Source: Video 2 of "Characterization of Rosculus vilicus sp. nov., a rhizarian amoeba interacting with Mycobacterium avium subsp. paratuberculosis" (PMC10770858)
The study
The authors culture and describe Rosculus vilicus, a small rhizarian amoeba (trophozoites about 7 by 5 µm) from a cattle drinking trough, and test what happens when it meets Mycobacterium avium subsp. paratuberculosis (MAP).

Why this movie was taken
It is part of the infection experiment. Amoebae were given MAP K10-GFP at 10 bacteria per amoeba for 2 h at 20°C, treated with amikacin for 2 h to remove extracellular mycobacteria, washed, and kept at 20°C in buffer with unlabelled E. coli as food. GFP (green) marks MAP; the amoebae have no stated label. Single panel, inverted fluorescence microscope; cells in relief suggest transmitted light was also used (not stated). Probably filmed 72 h post-infection. Frame interval and scale are not given; no clock or scale bar is visible in the two frames seen.

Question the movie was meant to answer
Where is the GFP signal relative to the amoebae, and how do the two behave over time?

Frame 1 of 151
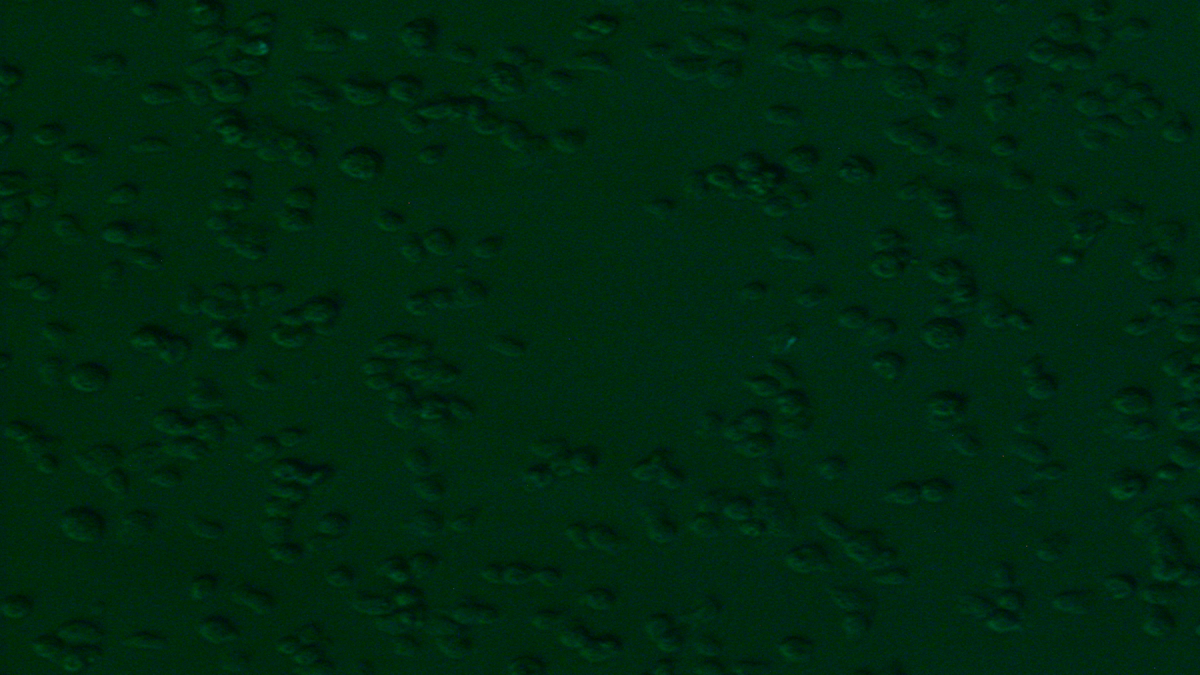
Rosculus vilicus trophozoites live by crawling over surfaces and engulfing bacteria, and here they share the dish with a bacterium that may be hard to digest. Amoebae normally enclose prey in a phagosome, which fuses with lysosomes and breaks the prey down. In macrophages, MAP survives by inhibiting this maturation (PMC8010319), and it also survives inside Acanthamoeba (PMC1534044); whether this small rhizarian kills, shelters or expels it is the open question. Because amikacin was used to remove extracellular MAP, GFP still present, probably three days later, would most likely come from bacteria that were taken up, though surviving or released bacteria are possible too. GFP reports the location of labelled MAP, but does not prove that it is alive.

The amoeba population is dense and intact in outline, with oval to elongated cells lying singly or in chains and clumps, among some larger, rounder ones that could be well fed, preparing to divide or rounding up. Clear MAP foci are few: one over an amoeba in the upper cluster, one rod at the edge of a thin, low-relief amoeba in the central gap, and one short rod beside the upper cluster with no cell outline around it. A bright spot on a small cell at the right is probably refraction, because it lacks the spectral signature of these foci. One frame cannot separate MAP inside a cell from MAP stuck to it; a focus travelling with its amoeba would favour carriage, inside or attached.

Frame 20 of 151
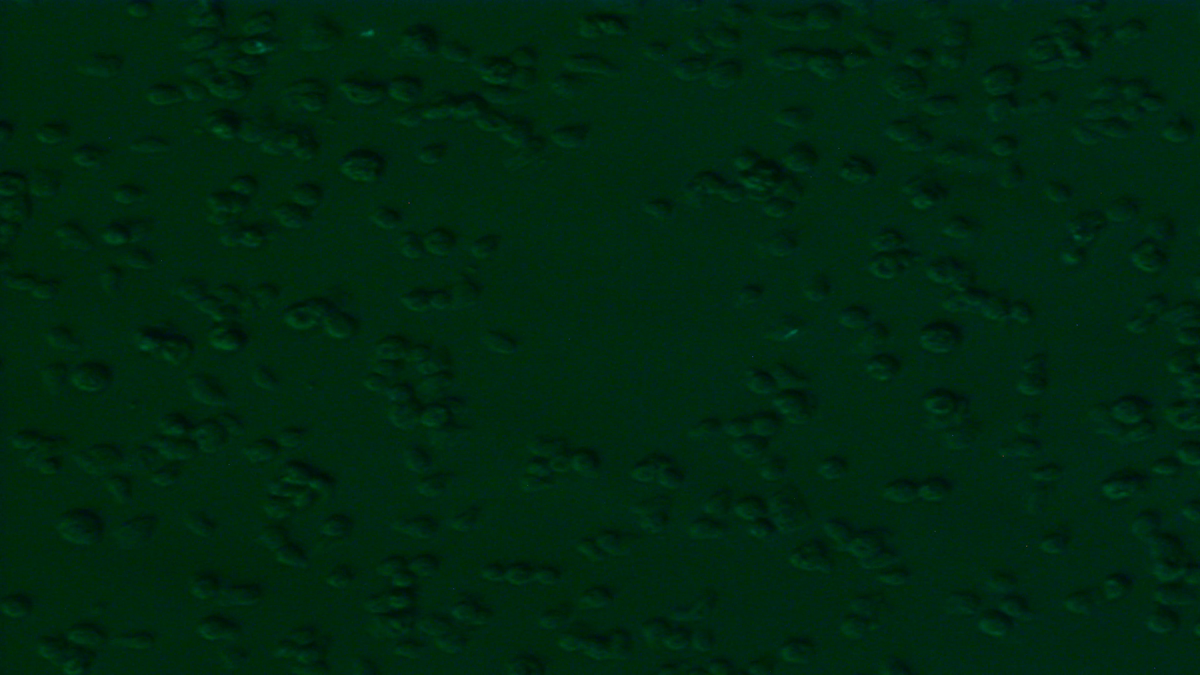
The amoebae are alive and crawling slowly, which argues against widespread death with MAP present. Neighbours shift by about a cell length or less. In one small group the cells slide from a diagonal stack into an arch, and elsewhere clumped cells loosen and regroup. Such uneven, local reshaping probably reflects actin-driven pseudopods and changing adhesion, since drift would carry every cell the same way.

The MAP foci behave differently from one another. The one in the upper cluster stays over its amoeba, consistent with bacteria inside or attached. The rod in the gap keeps its place at one end of its thin amoeba; as that cell stretches from a compact to a long outline, the rod swings toward the cell's new long axis, so cell and bacterium seem mechanically coupled. The short rod beside the upper cluster turns upright and then lies flat again while shifting about its own length, with no cell outline around it. MAP has no swimming machinery, so this looks like an extracellular bacterium, or a small clump, loosely settled and jostled by thermal motion or passing cells. Its survival of amikacin treatment, or release from an amoeba, could explain its presence.

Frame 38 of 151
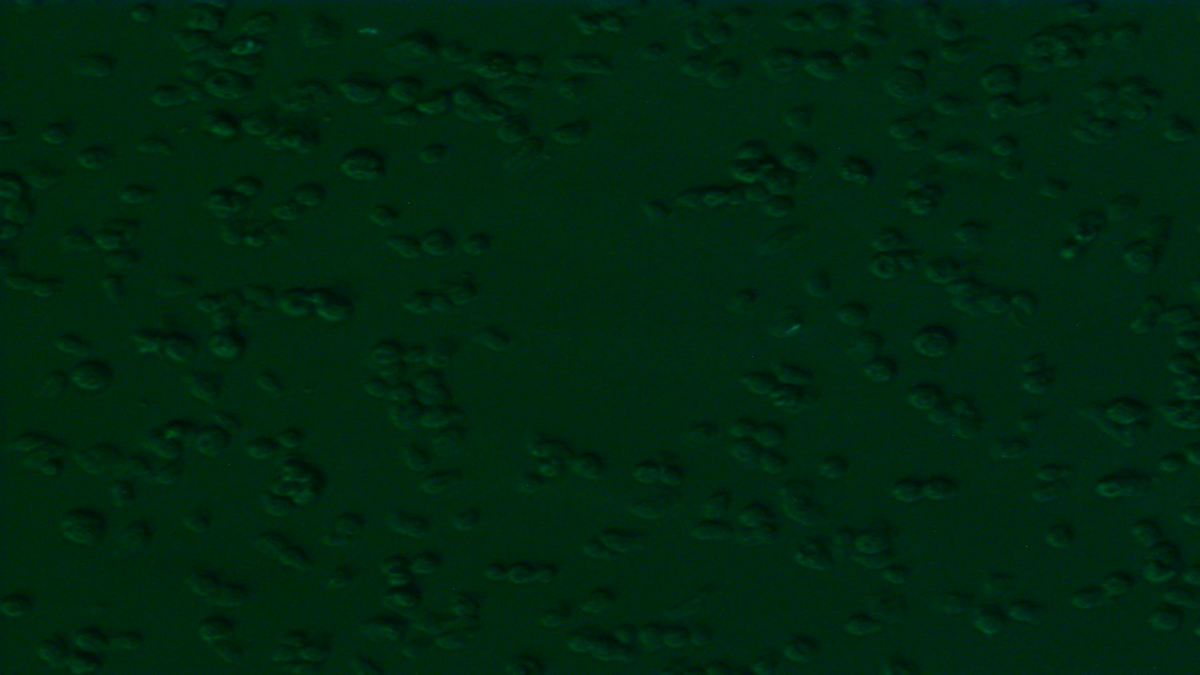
The amoebae keep rearranging by slipping past one another, and their contacts look loose and reversible. The arched group holds its curve for most of the interval, then straightens late into a row that nearly meets a neighbouring chain. Below it, an open cluster draws into a tighter clump, while many single cells barely move. This patchy activity fits crawling by individual cells. Adhesion to neighbours or shared feeding spots could hold the groups together, but neither can be tested here.

The MAP foci hardly travel. The one in the upper cluster stays over its amoeba as that cell shifts by about a third of its length, still compatible with MAP inside or attached. The rod in the gap remains at the end of its thin amoeba, which stays stretched, and moves with it by less than the rod's own length. The hostless rod beside the upper cluster keeps turning in place; its changing apparent length follows orientation and gives no evidence of growth. No uptake or release is visible.

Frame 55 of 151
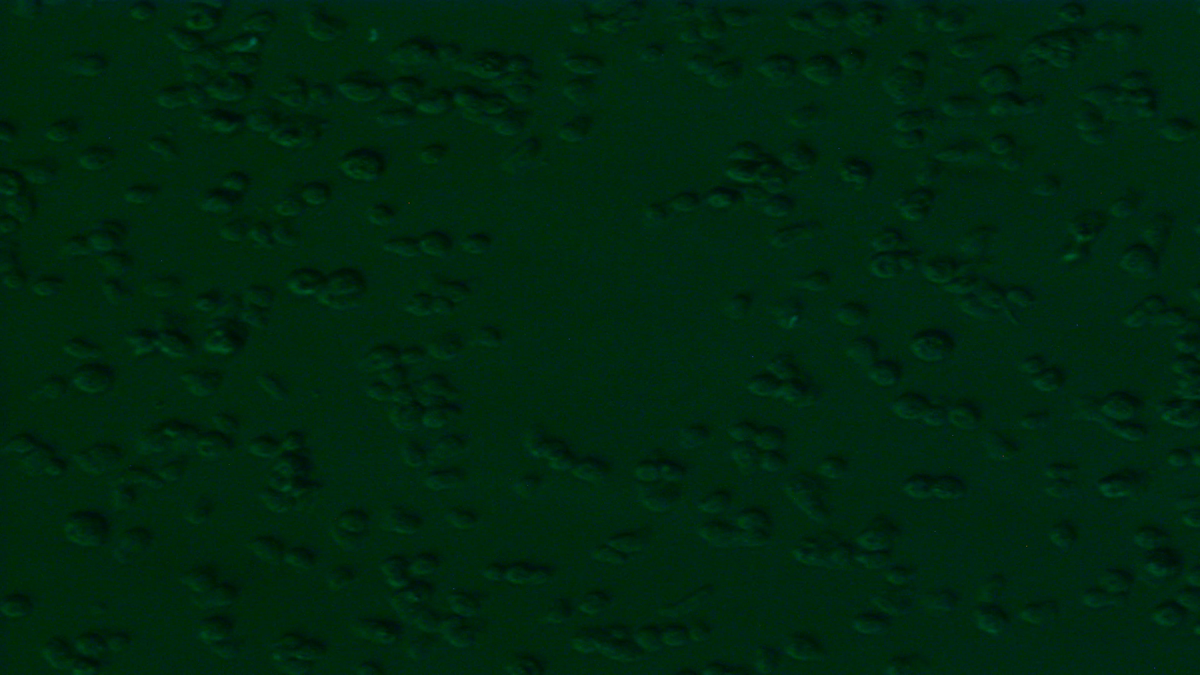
The amoebae keep exchanging neighbours, and the row that had nearly met the next chain now pulls away from it. Its cells slide together step by step into a compact pair of bodies, the larger still showing an internal boundary. That fits overlapping amoebae better than completed fusion, though division or engulfment cannot be excluded. Meanwhile the chain left behind bends toward a large rounded cell below. Opposite movements this close together point to individual crawling, probably actin-driven with weak adhesion, rather than drift.

The thin amoeba in the gap draws in from a stretched to a compact shape, and the MAP rod at its edge becomes more upright and somewhat dimmer as it does so. A bacterium that turns whenever its cell changes shape is probably held by that cell, in a vacuole or on the surface. The focus in the upper cluster still stays with its amoeba. The hostless rod beside that cluster alternates between a point and a short streak, which supports turning or focus change over growth. No uptake, release or lysis is evident.

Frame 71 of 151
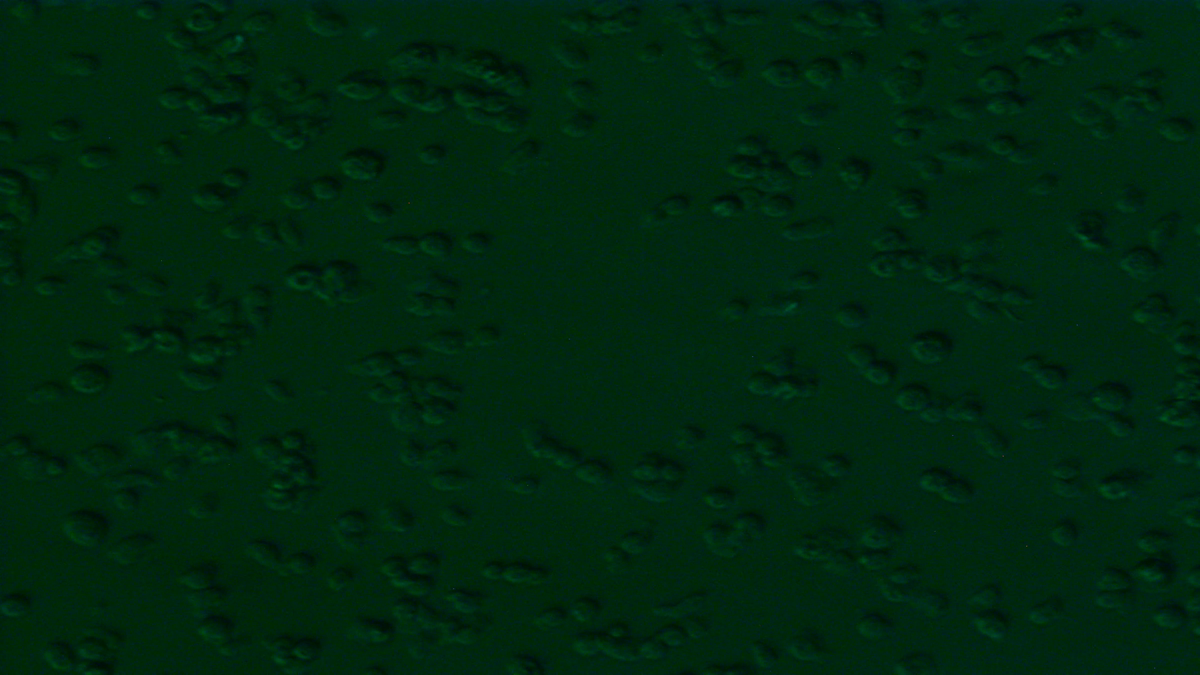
Some of the amoebae's larger bodies now look like temporary piles of small cells. The larger body of the compact pair gradually resolves into several lobes while its smaller partner stays distinct, so overlapping amoebae remain likelier than fusion. The body I called a large rounded cell below them also elongates, then opens into several smaller outlines, so it was probably a stack of amoebae too. Division would normally pinch one cell into two, so this loosening fits cells crawling off one another, though dividing cells could be hidden inside.

The thin amoeba in the gap stretches out again and crawls about half a cell length, and its MAP rod swings from steep toward horizontal, along the cell's long axis. The rod has now followed a full cycle of its cell's stretching and shortening, which strengthens the case for an amoeba host, but a bacterium stuck to the surface would turn the same way. The focus in the upper cluster moves with its amoeba by about a third of a cell length. The rod beside that cluster fades to a faint streak, which turning or a change in depth could explain without digestion. No uptake or release is visible.

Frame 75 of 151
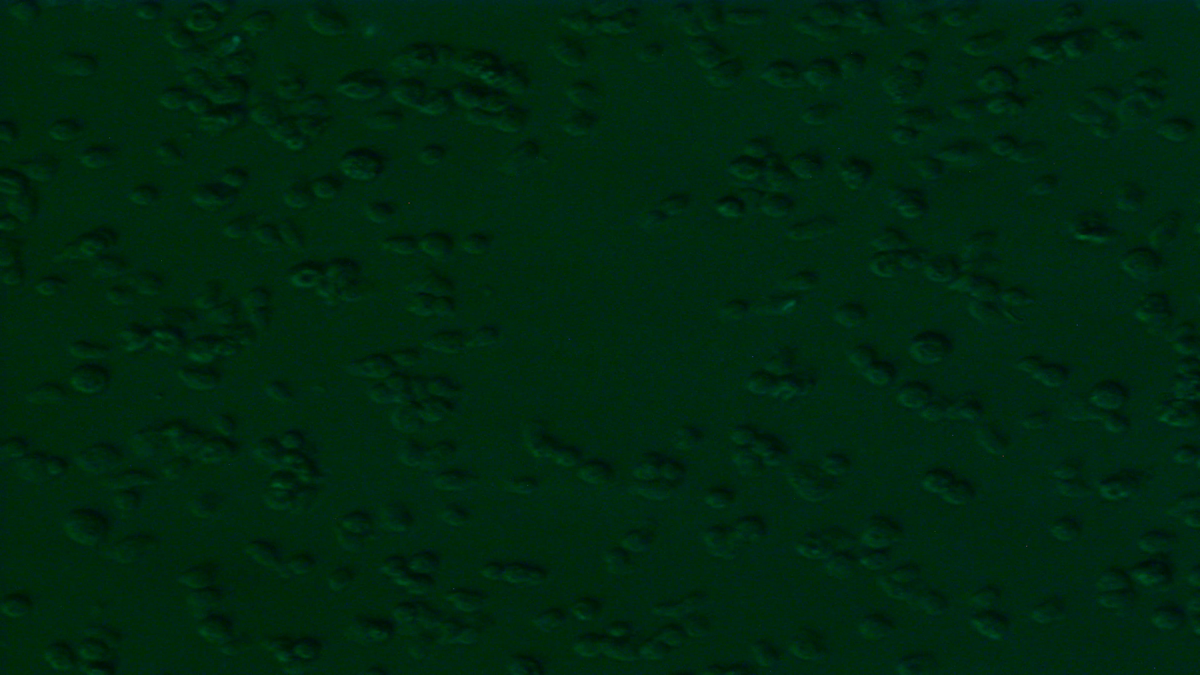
The amoebae change little over this short interval, mostly adjusting their contacts while staying in place. In the clump at the lower left, cells that were tightly stacked shift slightly apart, so the upper members separate more clearly from the pair below. Most neighbours barely move, which again fits local crawling and weak adhesion rather than flow. The large rounded amoebae nearby keep their outlines, with no sign of division or lysis.

The MAP rod beside the upper cluster changes from a faint streak to a broader, rounder spot, as expected if it tips toward end-on or moves in depth; digestion would not be expected to reverse like this. All three foci gain contrast together, so part of the brightening is probably optical and says nothing about GFP production. The focus in the gap still lies along its slender amoeba, and the one in the upper cluster stays over its cell. Both remain compatible with MAP held inside or stuck to an amoeba; neither shows uptake or release.

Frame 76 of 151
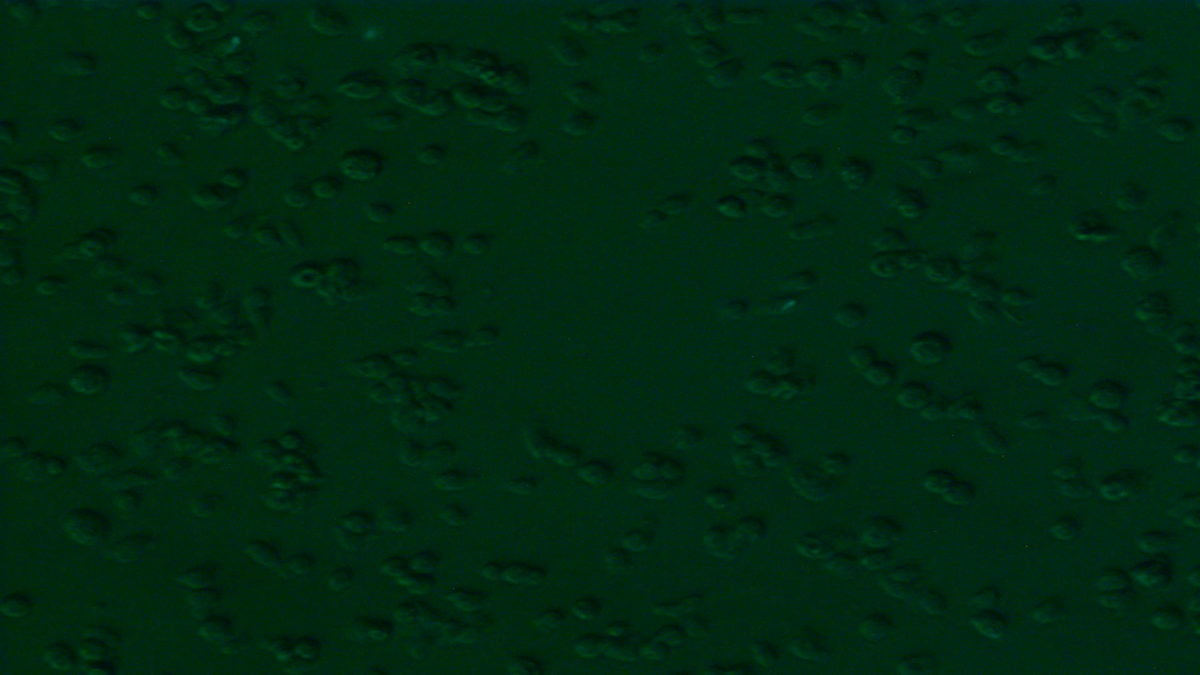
The amoebae show no clear new movement over this single-frame step. Cells in the lower-left clump and the looser group beside it keep their neighbours, and the large rounded amoebae keep their outlines. That fits the slow crawling seen earlier, in which contacts change over many frames. The slight differences in how sharply individual cells stand out are too small to count as shape change, division or lysis.

The MAP foci also hold their places: one over its amoeba in the upper cluster, one beside that cluster with no visible host, and one along the slender cell in the gap. The whole field brightens at this step, so the marginally clearer focus beside the cluster says nothing about bacterial growth or GFP production. The stable positions remain compatible with MAP inside an amoeba or attached to it, and the hostless bacterium can stay put because it lies on the surface and does not swim.

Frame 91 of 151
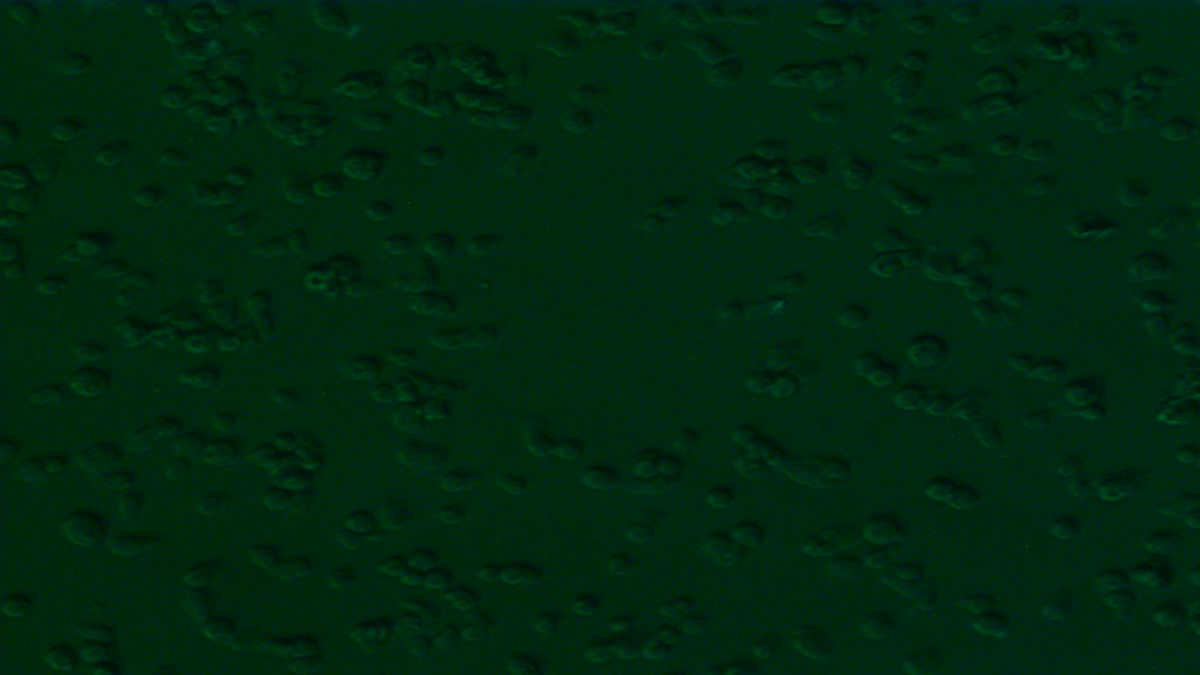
An amoeba now makes contact with the MAP rod that has so far had no host. A large elongated amoeba beside the upper cluster reaches toward it while the rod shifts by about its own length toward the cell, until the cell's tip touches it in the last few frames. Because MAP does not swim, the amoeba may have pulled it in by a thin pseudopod, or chance jostling may have closed the gap. This is contact, as precedes phagocytosis, but no uptake is seen.

The MAP focus in the gap keeps its brightness and moves with its slender amoeba, which now lies end to end with another cell; the focus stays at the trailing end. This is good support for carriage, though MAP could still be attached outside. In the upper cluster, the MAP-bearing amoeba crawls away from its former neighbours by most of a cell length and begins to overlap another cell, and its focus loses about half its contrast late. Brightening and fading of the whole field explains only a small part, so a change in depth or overlying cell material is likelier than sudden digestion.

Elsewhere the amoebae keep making and breaking contacts by crawling: the end cell of the lower central chain leaves its partners and reaches the neighbouring clump, while large rounded cells differ in how far they move.

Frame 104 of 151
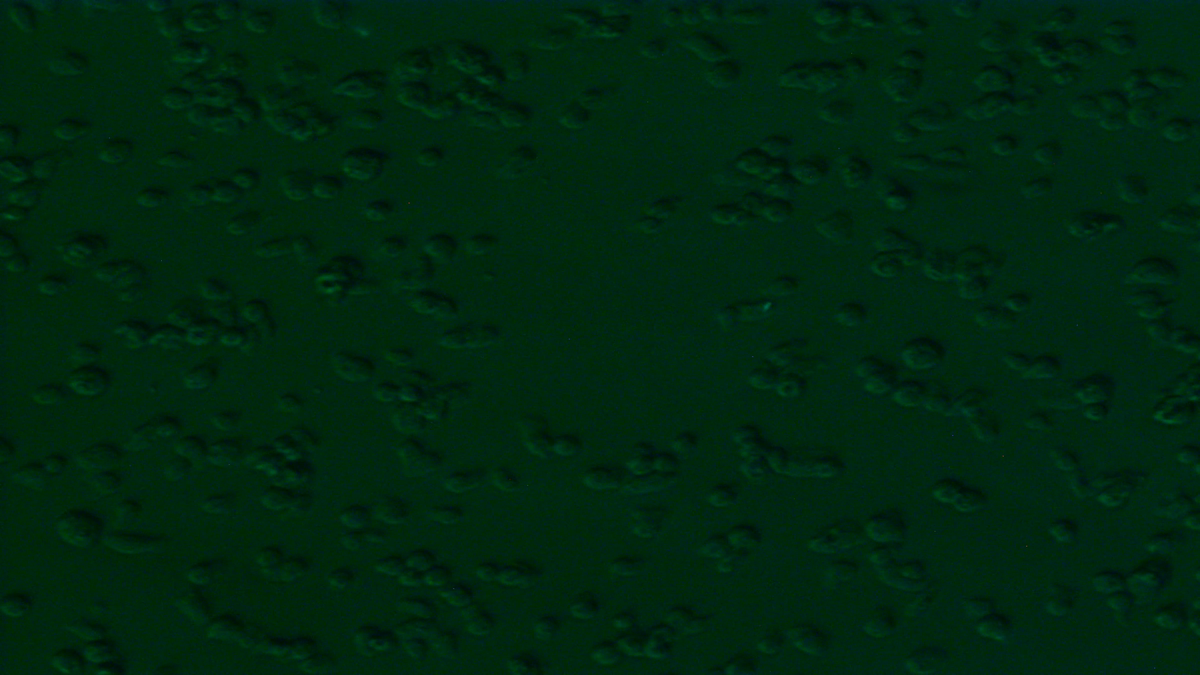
The amoeba that touched the hostless MAP rod lets it go again. The rod stays against the cell's tip for the first part of the interval, then lies a short distance away, turned and still distinct. Contact alone therefore did not lead to uptake here; phagocytosis needs the membrane to adhere and spread around the prey, and this bacterium may have been missed or held only weakly.

The MAP focus in the gap moves about its own length in the same direction as its slender amoeba and stays at the trailing end, growing steeper as the cell shortens. This repeated joint movement makes a free bacterium less likely, although surface attachment remains possible. In the upper cluster, the MAP-bearing amoeba slides over or under a neighbour, and the focus persists as a dimmer, curved signal along the edge of the overlapping cells. The overlap hides which cell carries it. The loss of brightness does not establish digestion, because depth and overlying cell material also change.

The amoebae keep changing contacts one cell at a time. In the diagonal chain on the right, the upper pair closes on the rounded cell behind it while the lower cells stay strung out, and the elongated end cell draws in. No cell is seen lysing or completing division.

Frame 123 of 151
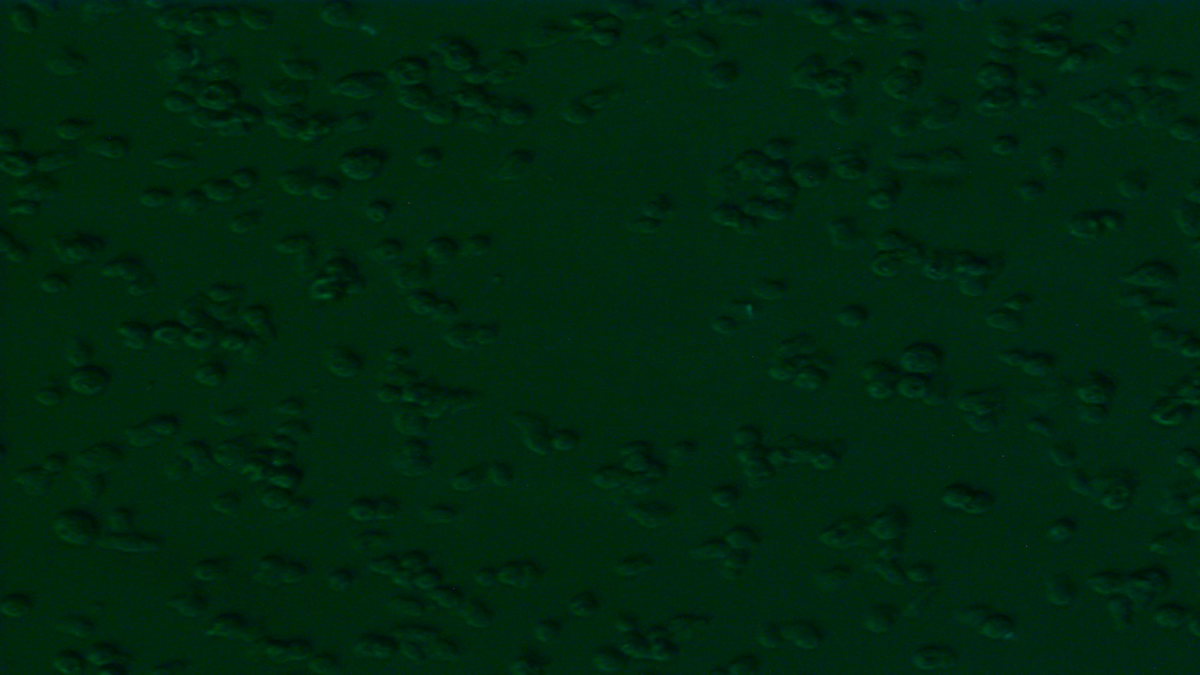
The slender amoeba pair in the gap comes apart, and the MAP stays with only one partner. What looked like one long host was two cells end to end: the leading one rounds up and moves off to one side, while the thin trailing one keeps the MAP rod at its rear edge, travelling more than half a cell length. As this host shortens, the rod swings from oblique to nearly upright. Continued turning with one cell's shape supports carriage by that amoeba, inside or firmly attached, and I see no release.

The hostless rod beside the upper cluster is approached again by the large amoeba, which extends a thin margin to its end. The signal in the upper cluster thins to a short curved streak along the edge of its overlapping cells. A further MAP focus, until now too faint to separate from its cell's relief, becomes distinct on the lower rim of an amoeba far below the right-hand groups and stays on that rim.

The amoebae keep regrouping. The upper cells of the right-hand chain tuck under a large rounded amoeba as the lower ones separate, and the loose group below the gap packs together. An elongated body nearby becomes beaded, which fits overlapping cells parting, though division remains possible.

